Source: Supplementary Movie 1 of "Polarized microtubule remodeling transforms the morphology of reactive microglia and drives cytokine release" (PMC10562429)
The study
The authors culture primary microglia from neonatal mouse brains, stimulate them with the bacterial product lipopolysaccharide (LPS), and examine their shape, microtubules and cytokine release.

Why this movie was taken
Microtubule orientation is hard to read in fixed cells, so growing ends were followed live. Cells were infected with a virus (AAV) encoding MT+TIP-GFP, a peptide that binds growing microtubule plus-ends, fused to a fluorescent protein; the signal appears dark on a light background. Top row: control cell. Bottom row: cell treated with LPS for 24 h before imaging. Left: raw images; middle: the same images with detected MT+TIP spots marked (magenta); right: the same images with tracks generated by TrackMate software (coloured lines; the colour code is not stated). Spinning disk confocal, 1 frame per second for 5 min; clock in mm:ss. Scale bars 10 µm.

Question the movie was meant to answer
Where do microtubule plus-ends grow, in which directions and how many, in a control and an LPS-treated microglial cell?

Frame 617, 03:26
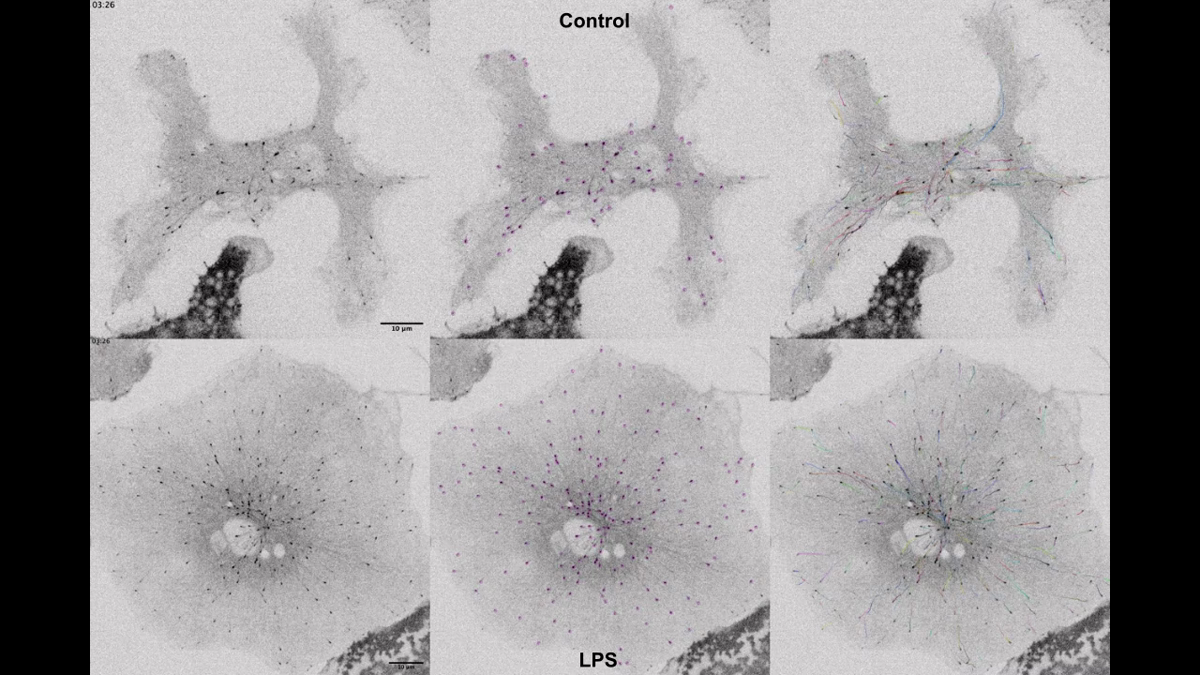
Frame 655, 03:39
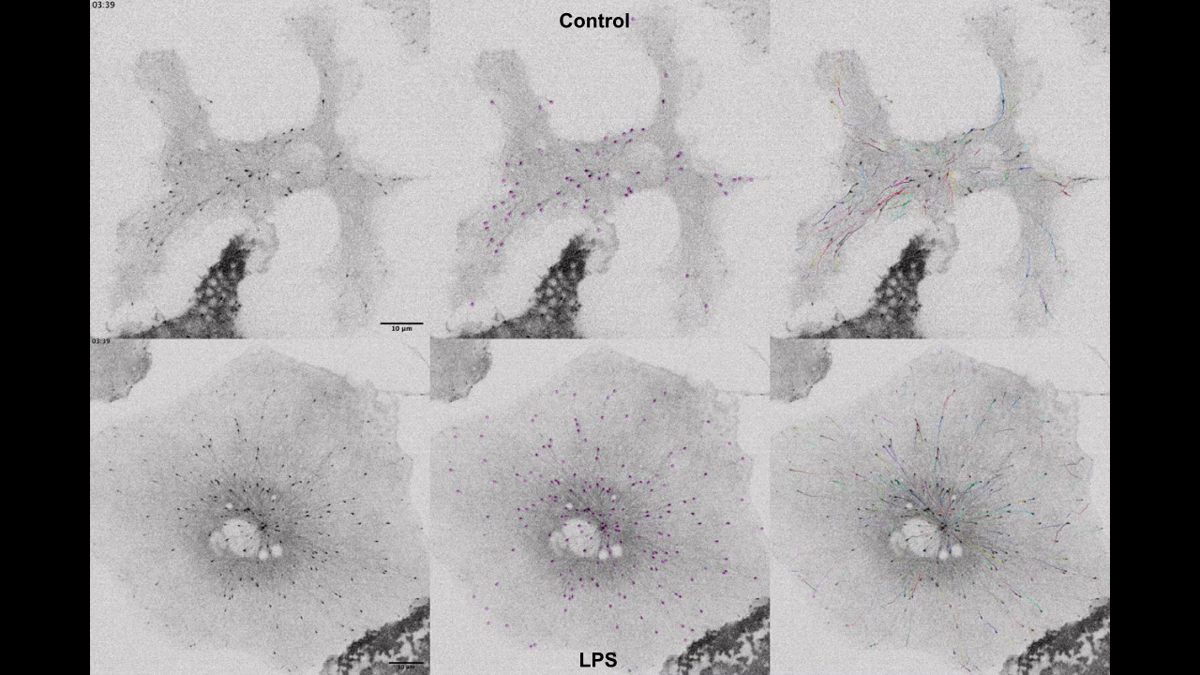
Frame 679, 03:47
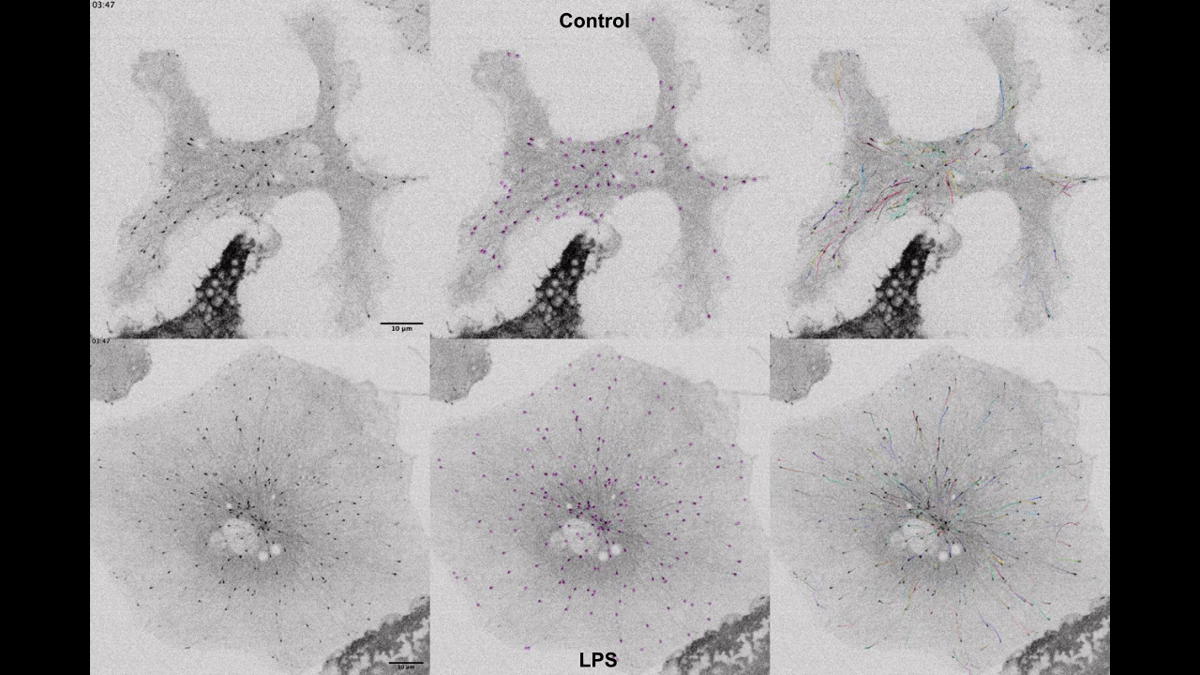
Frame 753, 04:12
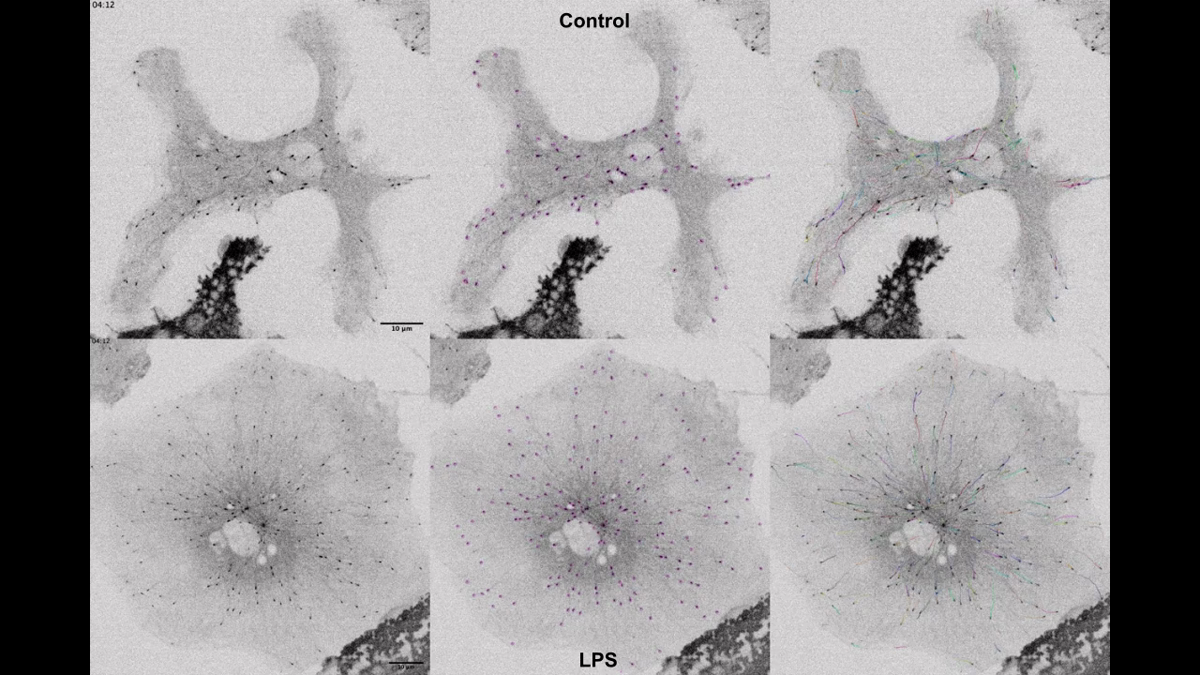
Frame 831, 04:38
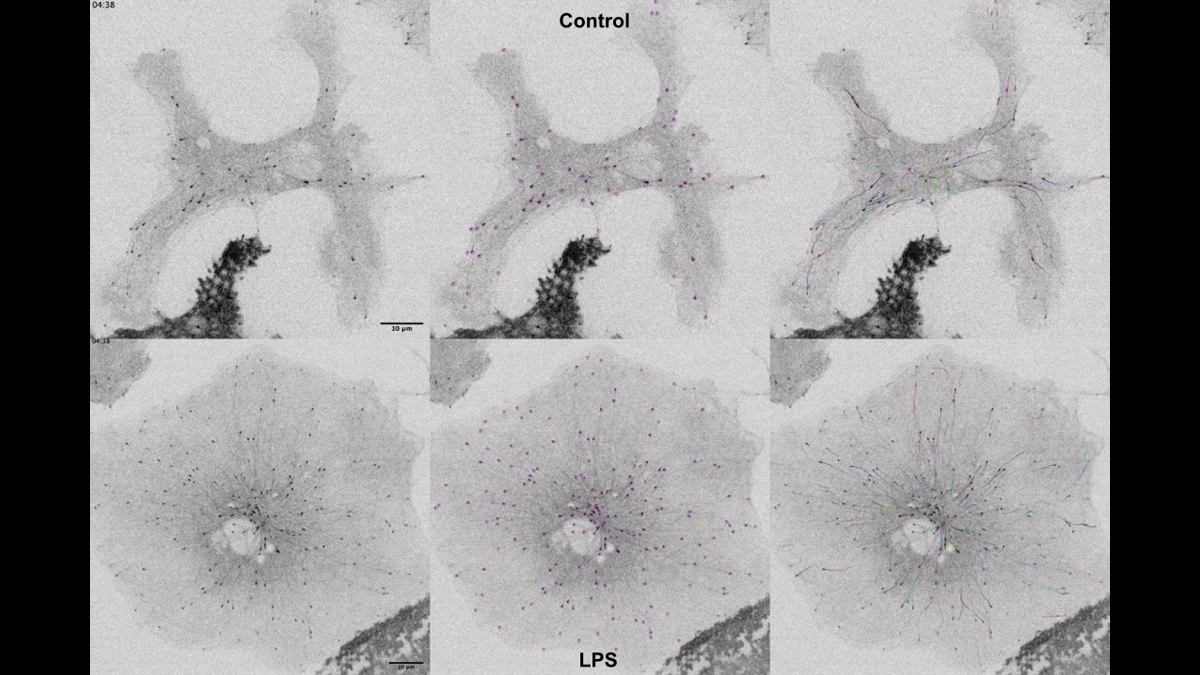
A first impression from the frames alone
The neighbour's lobe meets or nears the control cell's fringe, which is then lost and leaves a thin bridging strand. Frames: the neighbour's smooth lobe widens toward the control cell's ragged fringe (about 03:17-03:39) and turns ragged as they come close. The fringe and its rounded compartments are then lost by 04:12, and a thin beaded strand spans the gap to the end. Around 03:25-03:40 some comets leave the body's lower edge on a track that bends toward the same place. Inference: a brief contact may trigger retraction on both sides and leave a membrane tether or nanotube-like bridge, with microtubules growing toward the contact. The notes treated lobe, fringe and strand as separate events. Contact itself is not proven in one optical plane, and an ordinary retraction fibre remains possible.

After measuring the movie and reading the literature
Cells touch, but strand marks an older apex
In one control microglial cell, a neighbour's lobe appears to touch the cell's edge once, but growing microtubules were already reaching that spot beforehand, and the thin strand left there looks like an ordinary retraction fibre that is only sometimes linked to the neighbour.

This is one event in one cell pair, and the tests that would settle its cause (adhesion and membrane markers, z-stacks, repeated collisions) cannot be run on these data.

The first reader saw a neighbour's lobe approach the ragged lower fringe of a control microglial cell, the fringe vanish and a thin strand remain, and proposed that contact triggered retraction, drew microtubules in and left a tether.

The approach is real. The neighbour's thin lobe roughly triples in area and closes a gap of about 13 pixels (3 µm). The cells join in the image at frames 625-679 and 699-717, and the rim runs up to the fringe apex. Touching and overlapping cannot be separated in one plane. At the lowest threshold alone they also join at 473-479, so an earlier faint touch is possible.

Whether contact caused retraction is open. The fringe lost 12-17% of its area before contact and was nearly level during it, but its main decline began just afterwards, which favours the first reader. Against that, the same cell's left edge, far from the neighbour, also lost a large area. As a share of area the two losses were similar, so speed does not decide. The neighbour also makes lobes on its other side without visible contact.

The recruitment of microtubules fails on timing. Growing ends were already at the apex in frames 589-613, while the lobe was still microns away. Spots per frame there were 3.30 before contact and 2.84 during it, with almost none in the empty bay, though these are detections rather than verified comets. A lamella with a spike stood near the same place in frames 201-381: an older apex, though not the strand itself.

The strand is genuine and comet-like tracks run into it, but it does not bridge to the end. Of ten windows after frame 690, it is linked to the neighbour in three, broken in five and ambiguous in two. One break is a single measuring bin, and a gap in cytosolic label need not be a gap in membrane. An aligned neighbour spike and a late kink also leave a passing attachment possible.

The simplest account, about 65% likely, is a persistent edge point fed by microtubules whose fringe retracts and leaves a retraction fibre; the adhesion is inferred. The source paper's Fig. 4d and the passages read concern growth direction, speed and number, not this event. The nearest paper opened describes contact repulsion with microtubule alignment in fly macrophages; adhesion targeting and macrophage or microglial bridges are also known. Neither other movie can test it.

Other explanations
(a) Contact-triggered retraction on both sides. FOR: 1 of 1 clear contact is followed by loss of both lobe (from about 655) and fringe (from about 680). AGAINST: 12-17% of the fringe was lost before contact; contact-free loss happens at the left edge of the same cell. The rate comparison does not decide: the left edge loses more area per second (36.8 against 12.5 px/s, different box sizes), but as a share of its area over 15 s it is similar (about 41% against 28% with a relative threshold, about 34% against 40% with a fixed one; computed). About 20%; not excluded.
(b) Membrane tether or nanotube. FOR: linked in 3 of 10 windows, aligned spike, late kink. AGAINST: broken in 5 of 10; the line follows an older apex; no transfer seen. About 10-12%.
(c) Microtubules recruited by contact. AGAINST: same target and no higher count (2.84 against 3.30). FOR only if the possible touch at 473-479 was real, since counts rose from 1.00 to 2.12 around then, as the fringe itself grew. About 5%.
(d) Focus change or overlap in z. FOR: body signal dips near 640-655 and the lobe fades. AGAINST: comets stay sharp, the rim is continuous. May be part of (1); contact and overlap cannot be told apart. Stage drift was not measured separately.

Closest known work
Nearest: PMC4398973 (opened, a check, passages). Colliding fly macrophages overlap lamellae, align microtubules on a shared actin fibre and retract together at 2-3 times the free speed. Same: contact, then withdrawal, microtubules near the contact. Different: here plus-ends reach the site before the clear contact and faster retraction is not shown. Left as new: only that one mouse microglial cell shows a microtubule-served apex persisting through a touch and into a strand.
PMC11217342 (opened): microtubule tips targeted to a focal adhesion lead to its sliding and disassembly. Same: repeated arrival at an edge point, then retraction. Different: engineered targeting with adhesion markers.
PMC8608893 (opened): infers that contact repulsion spaces retinal microglia. Different: tissue and model.
PMC5561213 (opened): macrophage nanotubes, some with microtubules, by protrusion or cell separation. Different: continuous bridges.
PMC8527836 (opened): actin-dependent microglial bridges with proven transfer.
PMC4995097 (not opened, abstract only): KANK1-talin recruits microtubule-stabilising complexes to adhesions.

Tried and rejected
A first fringe curve showed a sharp contact-free loss at 463-507. It was an artefact: the background box was invaded by a thin lamella (208 falling to 202 at frame 501). With a clean box the dip nearly vanished, so it is not used. The mask-joining test used the old box and was not repeated; the box read 206-208 at the sampled frames 601-701, so the effect on 625-717 should be small. The claim that the left edge retracts 'three times faster' was dropped after allowing for area. Lower-right foot losses depend on threshold (14.8 or 33.1 px/s) and were dropped; the right-body box was too small and the upper-left tip was not remeasured. Comet speed and direction inside the strand were not fitted. 300 unique frames, as expected; no splice seen. Sheets in checks partly missed the region; checks replaced them. Searches: checks.

